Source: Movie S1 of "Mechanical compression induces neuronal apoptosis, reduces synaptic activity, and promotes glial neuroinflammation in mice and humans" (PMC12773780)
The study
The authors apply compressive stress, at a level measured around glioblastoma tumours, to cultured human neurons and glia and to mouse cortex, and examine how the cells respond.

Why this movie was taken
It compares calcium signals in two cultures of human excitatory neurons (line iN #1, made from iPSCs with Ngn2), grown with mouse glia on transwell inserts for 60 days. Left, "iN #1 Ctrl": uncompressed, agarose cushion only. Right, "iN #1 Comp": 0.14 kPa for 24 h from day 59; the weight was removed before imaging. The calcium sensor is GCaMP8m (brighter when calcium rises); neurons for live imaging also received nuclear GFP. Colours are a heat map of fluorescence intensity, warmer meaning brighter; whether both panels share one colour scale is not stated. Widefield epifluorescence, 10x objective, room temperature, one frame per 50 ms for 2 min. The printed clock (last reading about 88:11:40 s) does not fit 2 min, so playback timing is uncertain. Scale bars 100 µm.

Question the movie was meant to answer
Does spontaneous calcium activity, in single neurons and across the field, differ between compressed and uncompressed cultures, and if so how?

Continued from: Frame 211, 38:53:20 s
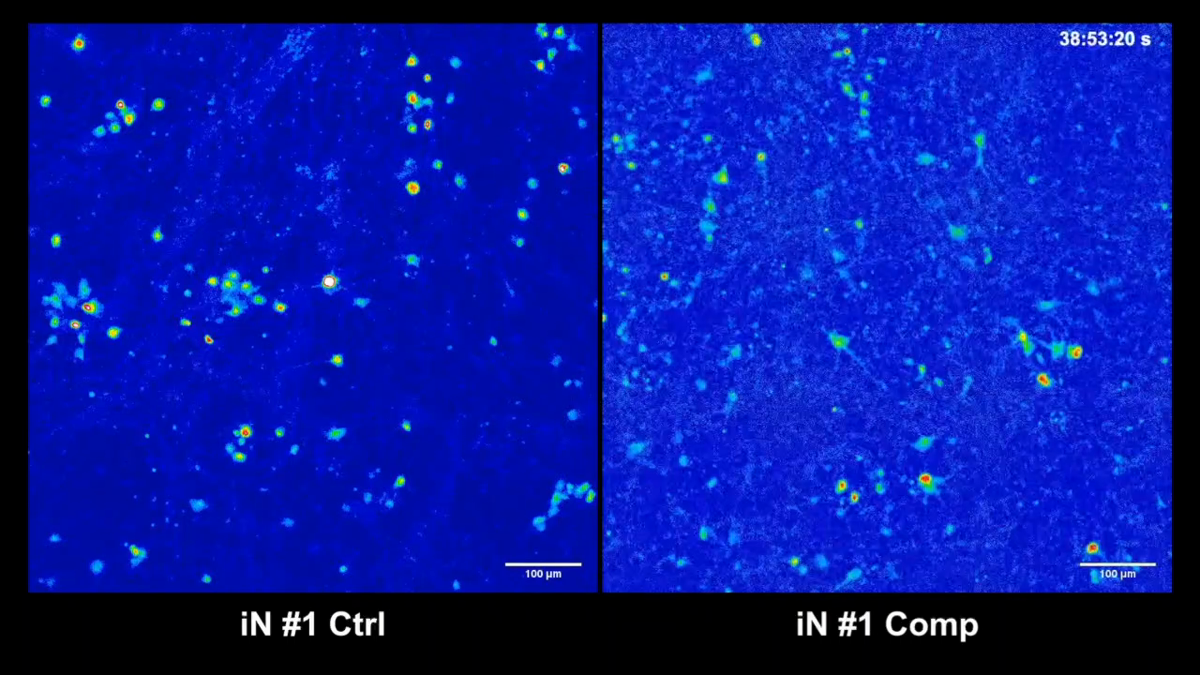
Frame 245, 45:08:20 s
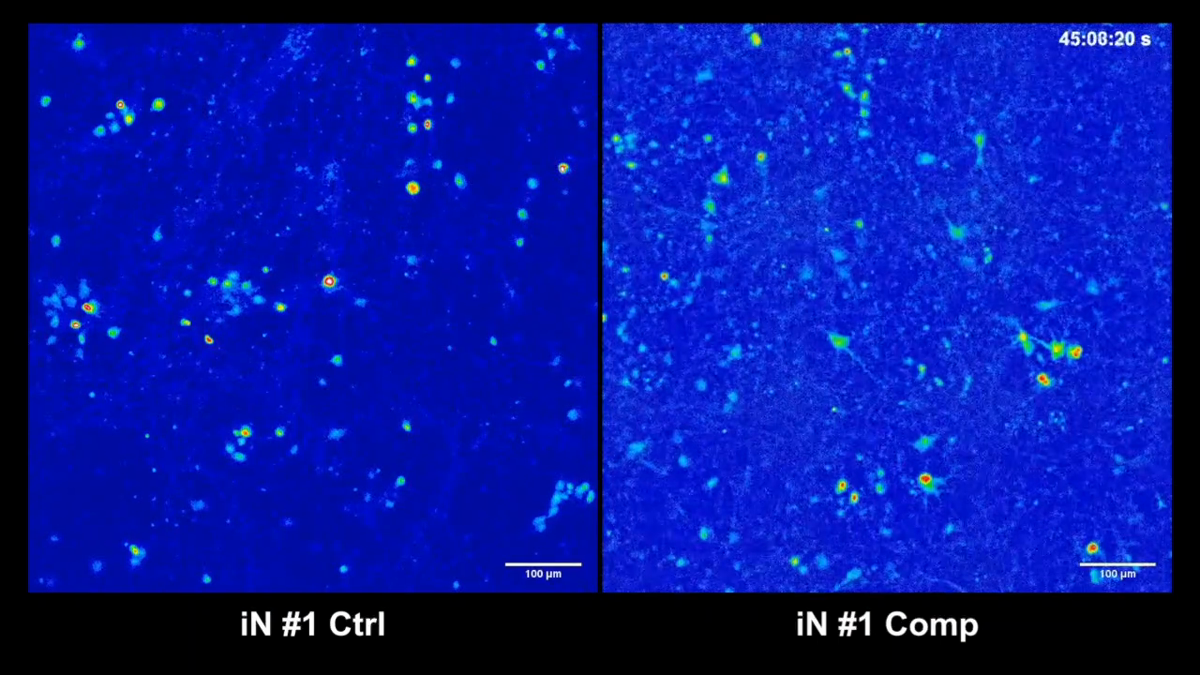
The control neurons have stopped bursting and are slowly clearing the last of their calcium, with no second round. Central and left clusters, isolated somata and the upper-left cells dim together in small, slowing steps. If the clock scales evenly, this tail runs to about 13 s after the peak. Slow extrusion, and perhaps calcium released back from mitochondria, could produce such a tail. The large neuron's core comes off the display ceiling and dims too, so it is not purely steady nuclear GFP: calcium probably contributes.

In the compressed culture, one soma in the right-hand cluster, probably the one that flashed alone earlier, brightens and partly recovers. It rises again about 1.8 s later and then stays raised with repeated small peaks to the end, while its bright neighbours change little. Such stepwise rises fit repeated spiking in one cell better than a single slow calcium wave. The central neuron and the rest of the field stay level, so this neuron fails to recruit the network. Compression again appears to spare some single-cell activity, with no shared burst.

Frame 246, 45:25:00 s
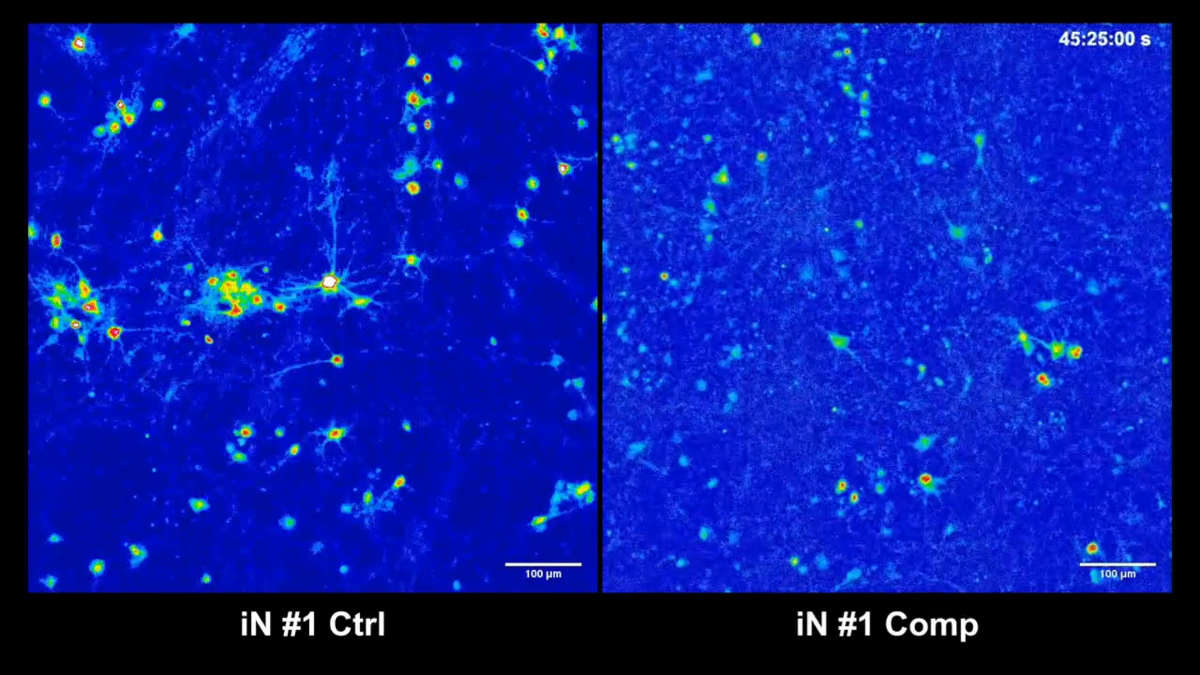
The control network has fired a fourth burst, while its neurons were still clearing calcium from the third. Left and central clusters, the upper-left group and many isolated somata gain calcium together within about 0.4 s, if the clock scales evenly. The large neuron's core and branches brighten together, supporting a calcium contribution to its core. A dim neuron below it now shines along with a long process, whereas a compact body beneath the central cluster stays unchanged.

Onset comes only about 14 s after the last, against about 24 s before, so a fixed recovery time cannot set the rhythm as I suggested. Recovery probably makes a burst possible, and chance spiking in excitable cells then ignites it. The upper-left cells join within this single step, so their late recruitment is neither confirmed nor excluded.

Compressed neurons stay level, and the soma that brightened in the right-hand cluster remains raised without recruiting neighbours. Another control burst thus passes without a compressed counterpart.

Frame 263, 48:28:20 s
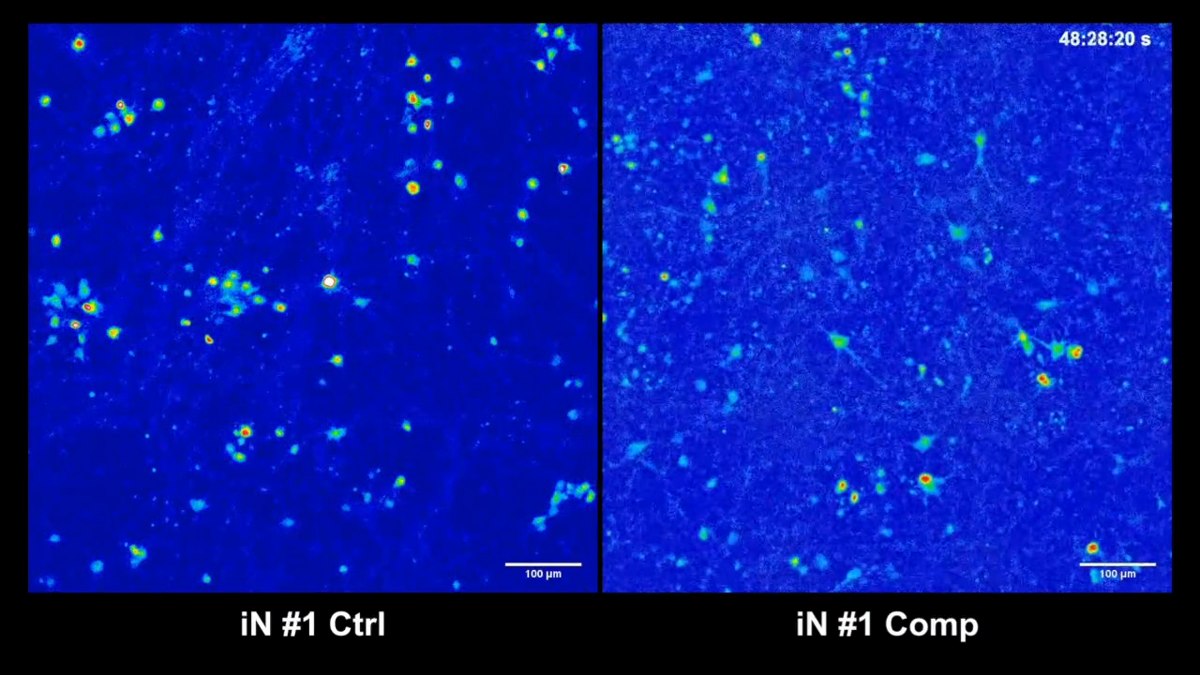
The control network ends its fourth burst, and its neurons are clearing calcium. For roughly the first 0.6 s, if the clock scales evenly, the left cluster and upper-left group climb slightly further while the central cluster changes little. This weakly supports central neurons leading, though the whole field had already joined. Calcium then drops, pauses about 1 s after the peak in a weak shoulder that slightly re-brightens the central, left and lower-right cells, and falls for good. The shoulder probably reflects a brief, feeble second round of firing. The large neuron's branches and the long process below it fade from view within about 3 s, but the faint patch beyond the ascending branch again persists, as after the third burst.

The central cluster takes about 3 s to lose half its rise, much like the third burst and longer than the second. A shorter preceding pause therefore did not clearly shorten this burst, so incomplete synaptic recovery did not obviously limit it.

Compressed neurons show no delayed burst. The raised soma in the right-hand cluster peaks again, then falls back over several seconds, consistent with repeated spiking that stops, and its neighbours are not recruited.

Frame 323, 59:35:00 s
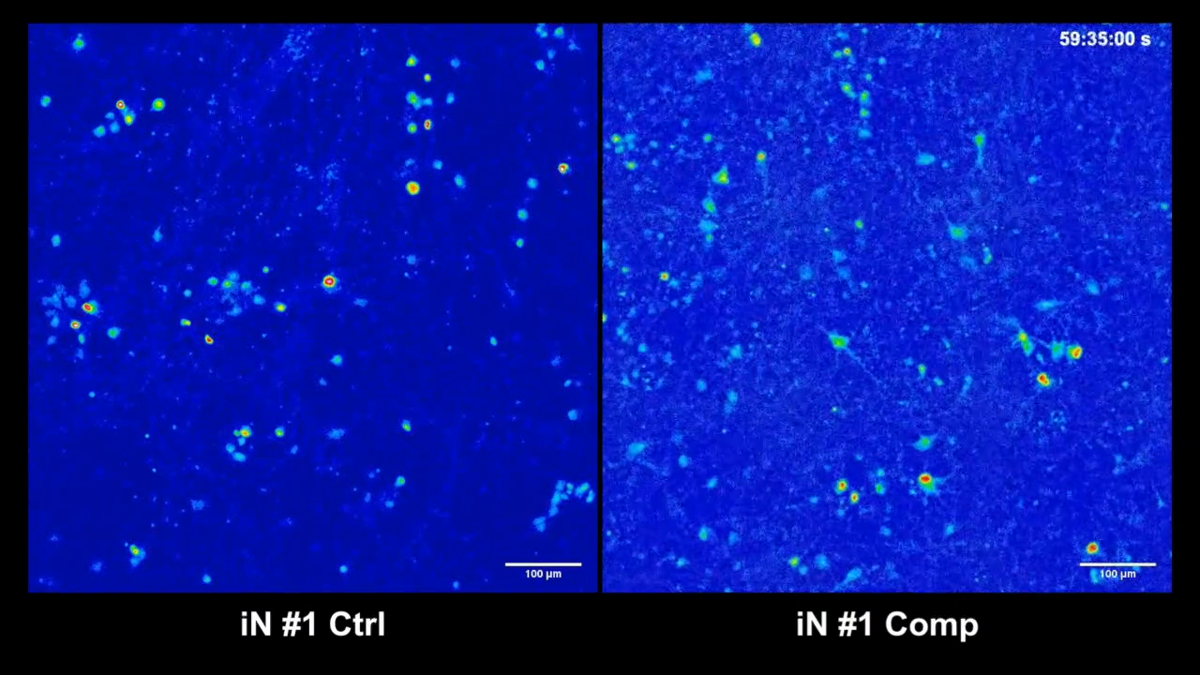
The control network has entered a pause after its fourth burst, and its neurons are clearing the remaining calcium. Central and left clusters, isolated somata and the upper-left cells dim together, mostly in the first half of the interval, then creep toward a floor. The large neuron's saturated core shrinks in step, again showing that calcium contributes to it, while compact bodies under the central cluster barely change. One neuron toward the upper right gains calcium modestly twice without recruiting others.

If the clock scales evenly, about 19 s have passed since the fourth burst began, longer than the 14 s gap before it. Similar recovery time thus does not guarantee a burst, which supports chance ignition of a recovered network. The patch beyond the ascending branch is still there deep into the pause, which strengthens the case for a steady signal from sensor-rich neurites or glia.

Compressed somata and processes stay level, with no clear single-cell transient. With the control also silent, this adds little to the comparison.

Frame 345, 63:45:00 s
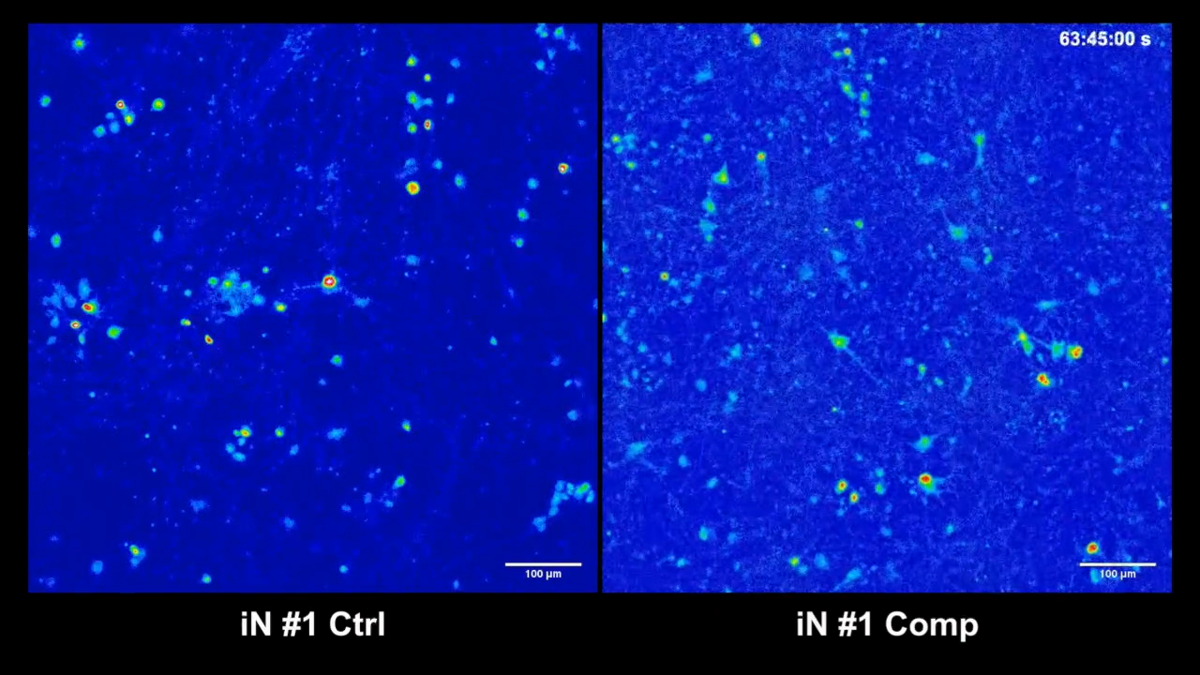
The control network ends its pause and begins a fifth burst. After holding near their floor, the central cluster, the large neuron with its branches, the left cluster and some neurons toward the lower right gain calcium within the last step, under 1 s if the clock scales evenly. The upper-left group has barely responded and the upper-right column changes little, so this is probably an early stage of recruitment. Central neurons also led the second and third bursts, which strengthens the idea that this region often ignites the network, probably through dense recurrent connections or more excitable cells. Differences in sensor level could still delay apparent onset elsewhere.

This burst starts about 25 s after the fourth, so the gaps run roughly 24, 14 and 25 s. That irregularity fits chance ignition once synapses and excitability have recovered.

Compressed somata and processes stay level, without a clear single-cell transient or any sign of a shared rise.

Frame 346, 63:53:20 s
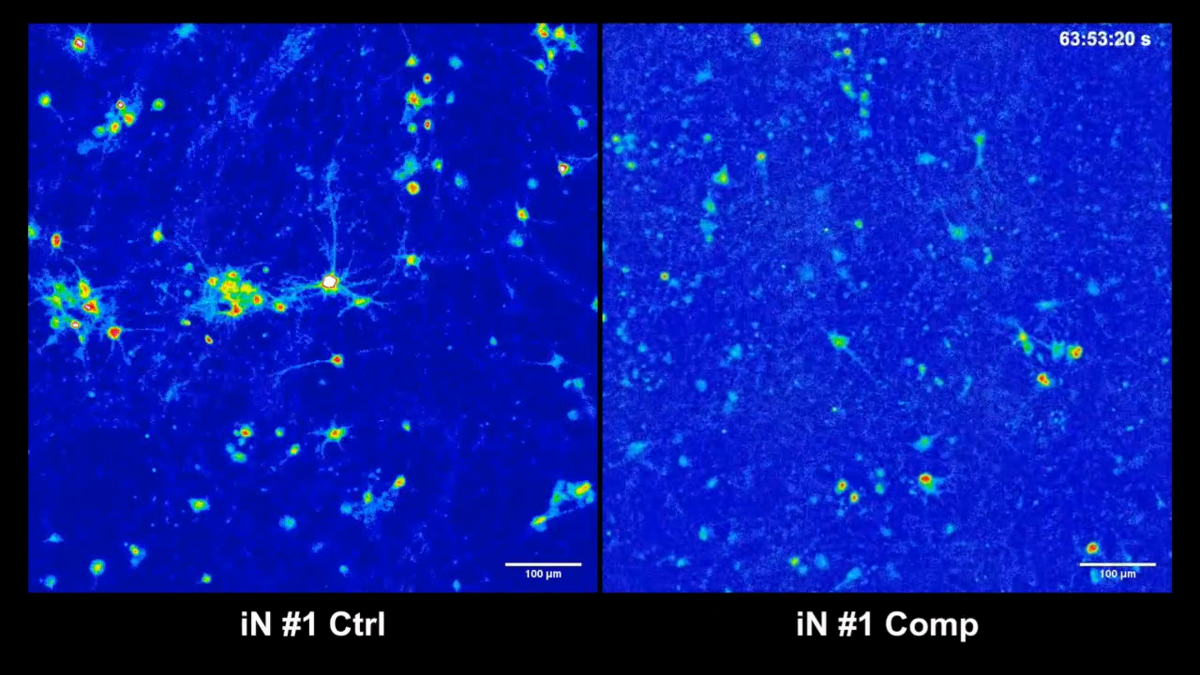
The control network completes recruitment of its fifth burst, with calcium rising in almost every cluster and many isolated neurons within about 0.2 s if the clock scales evenly. The central and left clusters climb steeply, and the large neuron fills its core and branches, including the full ascending process. The neuron below it again shines along its long process. The upper-left group, which had barely responded, now joins, as do neurons near the top and lower right. This supports a central lead, though by only a fraction of a second.

The upper-left group lies roughly 280 µm from the central cluster, so spread this fast fits axonal spikes and glutamatergic synapses. Glial calcium waves in other cultures travel only tens of micrometres per second, far too slowly. The compact body beneath the central cluster and a round cell beside the upper-left group do not join, fitting steady nuclear GFP or inactive cells.

Compressed somata and processes stay level, so a fifth control burst again has no compressed counterpart.

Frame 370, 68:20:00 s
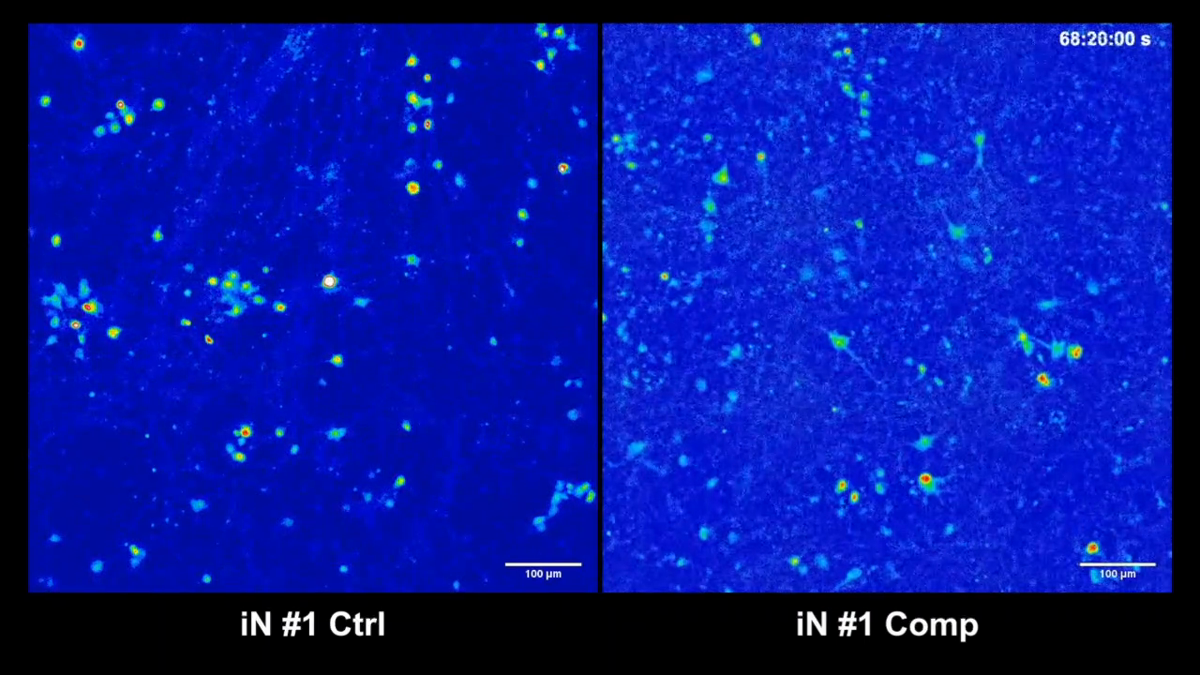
The control network's fifth burst reverberates instead of ending in one decay. After the peak, calcium falls, rebounds across the central and left clusters and the large neuron, falls again, then rebounds once more before a sustained decline. The central cluster's rebounds weaken, while the large neuron's branches reappear in place each time, so renewed firing, not slow clearance, prolongs this burst. If the clock scales evenly, the rounds come about 2 s apart.

In models of other Ngn2 networks, strong short-term synaptic depression breaks a burst into fragments, and asynchronous glutamate release, NMDA currents or facilitation can sustain several of them (PMC11589196). Some such mix probably applies here, with deepening depression and afterhyperpolarization ending the last round. The first recorded burst also rebounded. The third followed a similar pause yet gave only a plateau, so recovery time alone does not set the number of rounds.

Compressed somata and processes stay level, with neither a shared burst nor any reverberation.

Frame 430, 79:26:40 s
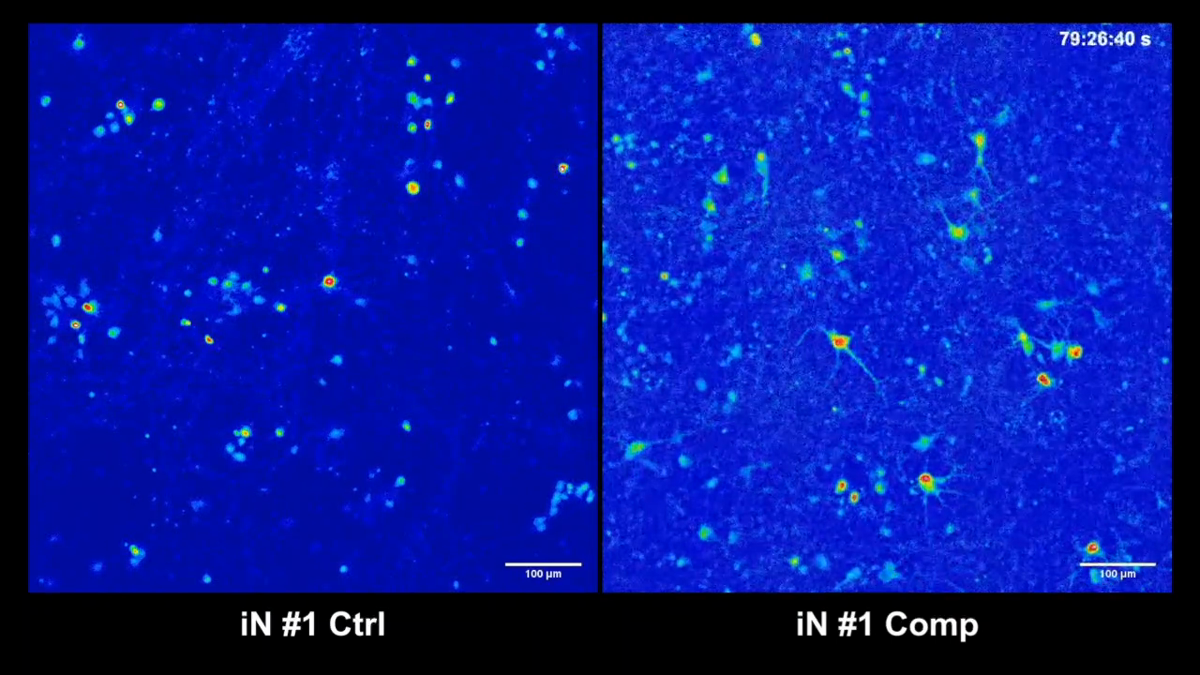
The compressed network has fired its first field-wide burst of the movie and is already clearing it. Its neurons stay level for most of the interval, then within about 0.8 s, if the clock scales evenly, calcium rises from rest to peak across cells some 600 µm apart. The central neuron, the upper-right neurons, an upper-left pair and cells along the lower edge gain calcium first. The lower-left neuron, the large cell below the centre and the right-hand cluster follow within the next half second. Their processes light up too, so these neurites were present but dim, not lost. Only about two fifths of the clearly visible somata respond, which argues against an illumination shift and suggests partial recruitment, though some may be inactive or dominated by nuclear GFP. By the end the central neuron keeps less than half of its rise.

Such fast, staged spread fits spikes and glutamatergic synapses, so compression left a connected network able to synchronise. Shared bursting is rarer, first seen after about 106 s against five control bursts by then. Higher ignition threshold, weaker synapses or fewer active neurons could explain this.

Control neurons meanwhile clear calcium from the fifth burst, quickly then slowly, and remain in a pause about 21 s after its onset. One toward the upper right fires twice without recruiting them.

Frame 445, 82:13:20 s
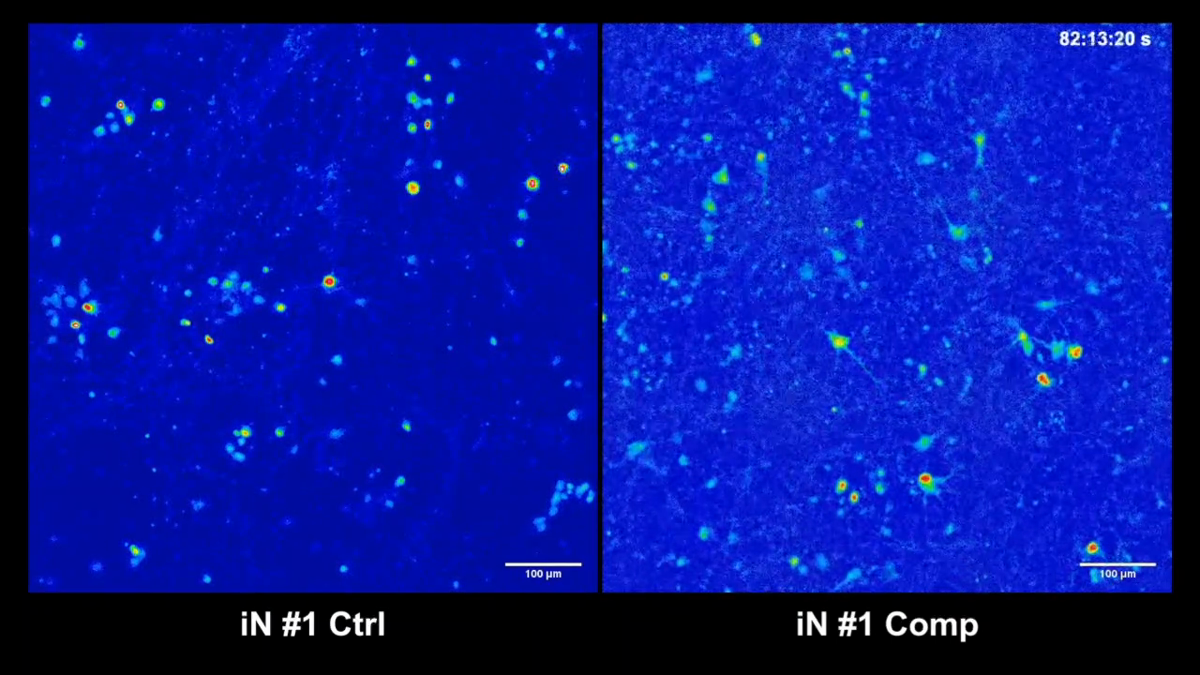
The compressed network's burst is over, and its neurons are clearing calcium without a second round. The central neuron, the upper-right pair and the lower-left cell dim together, faster at first and slowly afterwards, and most fall to a tenth or less of their peak rise. The central neuron is slowest and still keeps nearly a fifth. Its thin side process vanishes first, while its long descending one returns to the faint level it had before the burst. The bright compact somata in the right-hand cluster change little. This common rise and fall confirms a shared transient rather than a lasting calcium load. The central neuron loses half its rise in about 1.5 s if the clock scales evenly, similar to the control's second burst, so grossly failed calcium extrusion is unlikely. With only part of the population recruited, recurrent drive was probably too weak to sustain a plateau or reverberation, although the control's second burst was equally simple.

The control network stays in its pause until, in the last step, one neuron near the right edge brightens sharply. It is the cell that spiked by itself in earlier pauses, and its neighbours have not yet followed. Whether this spike stays local or begins a burst cannot be told from one step.

